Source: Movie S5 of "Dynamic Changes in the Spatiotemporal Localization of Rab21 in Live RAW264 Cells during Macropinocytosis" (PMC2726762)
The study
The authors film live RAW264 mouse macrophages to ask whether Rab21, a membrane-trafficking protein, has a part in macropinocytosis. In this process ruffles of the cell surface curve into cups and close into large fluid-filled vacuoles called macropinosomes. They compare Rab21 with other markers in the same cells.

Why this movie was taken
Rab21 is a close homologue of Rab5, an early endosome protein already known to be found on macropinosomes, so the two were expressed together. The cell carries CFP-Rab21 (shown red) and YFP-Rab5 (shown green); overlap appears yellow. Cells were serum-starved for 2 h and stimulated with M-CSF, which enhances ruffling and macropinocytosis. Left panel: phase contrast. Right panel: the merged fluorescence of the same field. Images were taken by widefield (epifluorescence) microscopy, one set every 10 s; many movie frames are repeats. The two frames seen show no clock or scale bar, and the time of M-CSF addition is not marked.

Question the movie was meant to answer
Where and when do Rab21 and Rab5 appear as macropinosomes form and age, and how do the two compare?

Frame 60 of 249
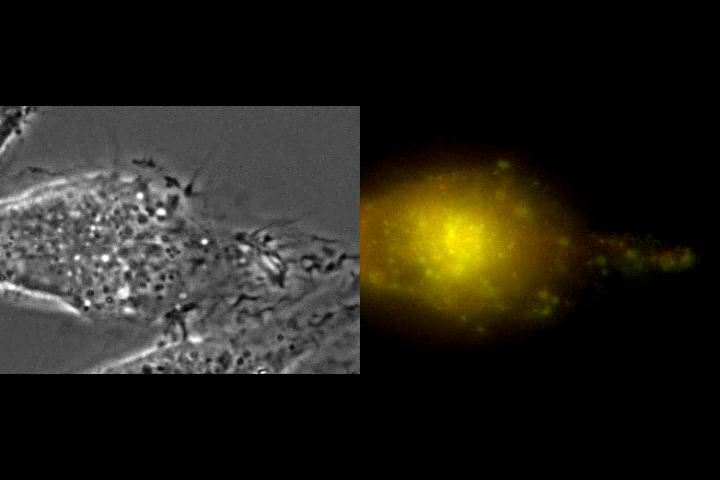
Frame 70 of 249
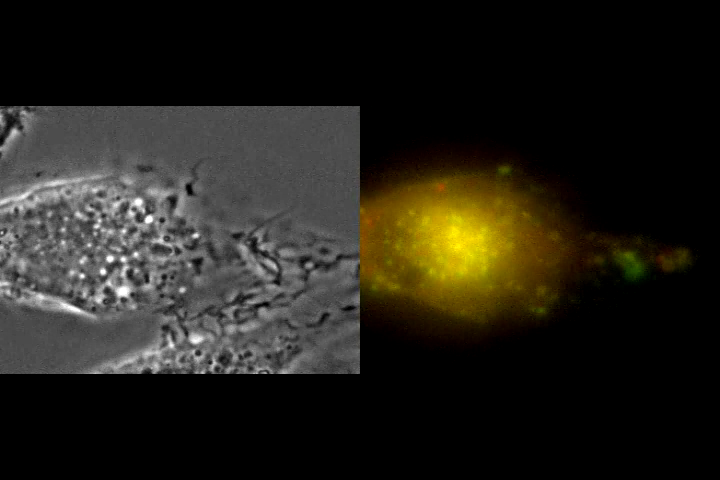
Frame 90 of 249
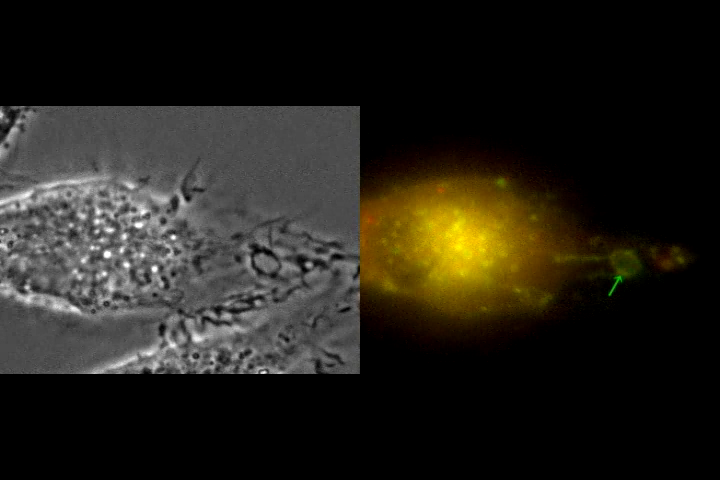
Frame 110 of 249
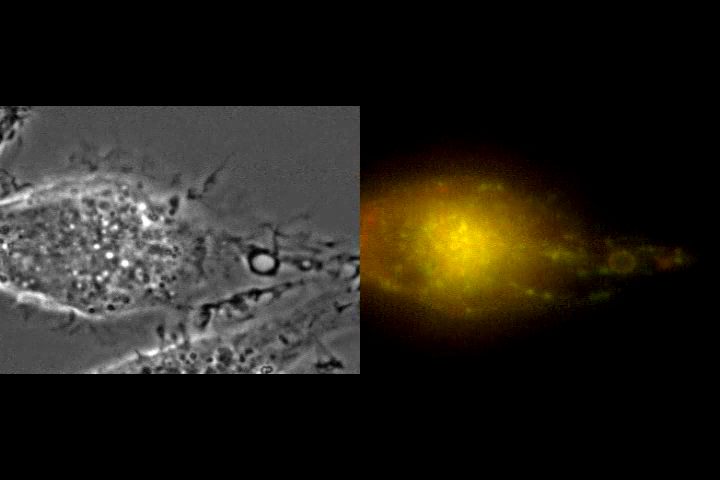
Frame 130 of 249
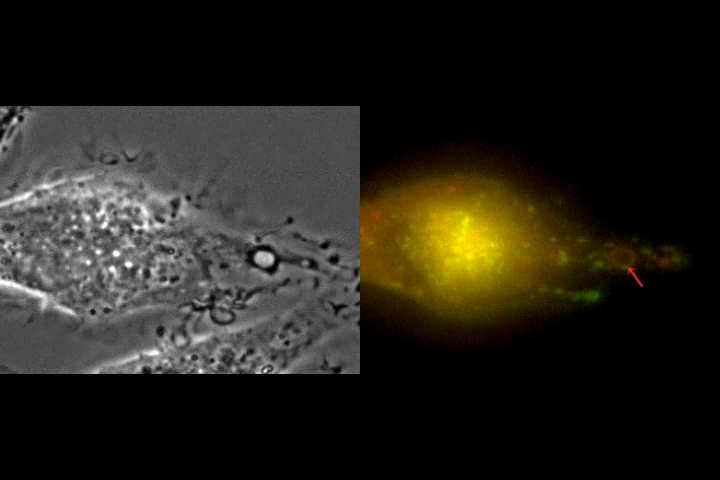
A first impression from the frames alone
Transient Rab-positive tubules link the young vacuole with the cell body, then become puncta. Seen: thin lines carrying Rab5 with some Rab21 run between the ring and the cell body at 84-105, while Rab21 is joining the ring. By 110-126 separate puncta lie along the same corridor. Established: macropinosomes can extend tubules that retrieve membrane, usually described with sorting nexins. Inference: the vacuole may export Rab5-bearing membrane during the Rab switch, so some Rab5 loss could occur by tubule fission as well as by GTP hydrolysis and extraction. Incoming endosomes aligned on microtubules are the main alternative.

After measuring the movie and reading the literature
Rab5 and Rab21 lines beside one new macropinosome
Beside one newly forming fluid-filled vacuole in one macrophage, two thin lines carrying Rab5 and Rab21 appeared on the side facing the cell centre for about half a minute; they are probably membrane tubules, but whether they carry Rab5 away from the vacuole was not tested.

What could not be tested comes first. One vacuole in one cell was filmed with both Rabs, in widefield, every 10 s. There is no 3D, no photobleaching and no marker of microtubules, sorting nexins or fluid. Membrane continuity, direction of flow and cause of Rab5 loss are therefore inferences.

Seen: as a macropinosome closes on a thin process, two lines carrying Rab5 and some Rab21 appear on its body-facing side. The upper one begins at frame 79 and stands about six to nine null spreads above background at frames 84-94; its inner end moves about 44 pixels towards the body in 50 s, roughly 0.1 um/s. The lower one joins the vacuole at frame 104 and shortens to a spot. No fold lies beneath them in phase contrast.

Two parts of the first reading narrow. The upper line is unbroken to the vacuole in 1 of 6 exposures, and the gap narrows again at frame 109. A spot was already in the corridor and became the line's tip, so only 1 of 2 lines is seen becoming a spot.

The best account, about 70%, is tubules drawn from the closing vacuole, perhaps after fusion with that neighbouring endosome. Rab5 in the corridor grows about four-fold and the colour departs from the earlier spot. An endosome arriving at the vacuole is the main rival. A Rab21 extension faces the cell body in 2 of 5 other movies, S7 and weakly S6, but in S7 it persists and folds adjoin it, so break-up is not repeated.

That export is the main cause of Rab5 loss is unlikely, about 20%. Vacuole Rab5 fluctuated without steady fall during growth of the upper line, then dropped from 11.3 k to 4.7 k (frames 104-124), while Rab21 fell only from 9.3 k to 8.2 k. Evidence the other way: the drop coincides with shortening of the lower line, the upper line is modestly Rab5-rich in 5 of 6 exposures, and Rab21 was still being recruited, which could mask its export. A contribution is open.

Fig. 5A at 160 s and Fig. 7 at 250 s show such extensions unlabelled; the passages read do not discuss them. Tubules departing new macropinosomes are known with SNX5 and, on Rab5-positive ones, with JIP4. Rab10 tubules in this cell line lack Rab5. What remains new is Rab5 with Rab21 on such lines, in a single case.

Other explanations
1. Incoming endosome docking or fusing with the vacuole (about 23%). For: a spot lay in the corridor from at least frame 49 and became the tip; gaps in 5 of 6 exposures; the vacuole-side end moved towards the ring from frame 104 to 109. Against: net motion of the body-side end is away from the vacuole, signal grows about 4-fold, colour differs from the earlier spot. A mixed case (endosome fuses with the cup, then is pulled away) fits and cannot be excluded.
2. Fold or open tail of the cup (about 5%). For: closure not complete in phase at frame 84; lines run tangent to the vacuole. Against: phase is featureless under them. In S7 this rival is stronger because dark folds adjoin the vacuole.
3. Noise or compression (under 3% for existence). The Rab21 content of the lines is less certain: the paper states a crosstalk check for GFP/CFP, not CFP/YFP, and movie colour is compressed. Tip spots at 1.1-1.3 show the channels do separate.
4. For Rab5 loss: selective extraction from the membrane, or non-selective export with Rab21 refill. Not separable here.

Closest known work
Nearest: PMC2576169 (opened by keyword), SNX5: states from earlier work that SNX5 tubules 'extend and depart from the newly-formed macropinosomes', and models microtubule-dependent traffic to perinuclear endosomes before the Rab7 stage. Same: young vacuole, direction, departure. Differs: SNX5 marker, not Rab5/Rab21; HEK293 work.
PMC8325962 (opened by keyword), JIP4/Phafin2: tubules on Rab5-positive early macropinosomes in RPE-1 cells, continuity shown by CLEM. Differs: recycling marker, no Rab21.
PMC8203412 (opened by keyword): same RAW264 line, Rab10 tubules from premacropinosomes moving centripetally on microtubules. Differs: they lack Rab5 and come from cups that do not mature.
PMC4179697 (opened by keyword): review of Rab21 timing and of SNX5-tubule departure; no Rab21 tubule in passages returned.
PMC9203271, PMC9630563: abstracts only.
Left as new: Rab5 with Rab21 on such lines, on one vacuole, starting as the cup closes.

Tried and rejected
Fold or ruffle under the lines: rejected for S5 on the phase overlay. Repeated frames: one frame per exposure used. Bleaching or focus: cell-body signal stable. Lower-line integrals after frame 119 discarded, background band contaminated and values negative. Ring measure uses the upper half only, to avoid the arrows, and scatters (8.7 k at frame 89, 8.4 k at 144). Background choice changes upper-corridor values by up to about 30% or more. Tip position below x about 550 is uncertain in cell-body glare. The first version said the ring was 'flat' and the line matched the ring's colour; both were narrowed.

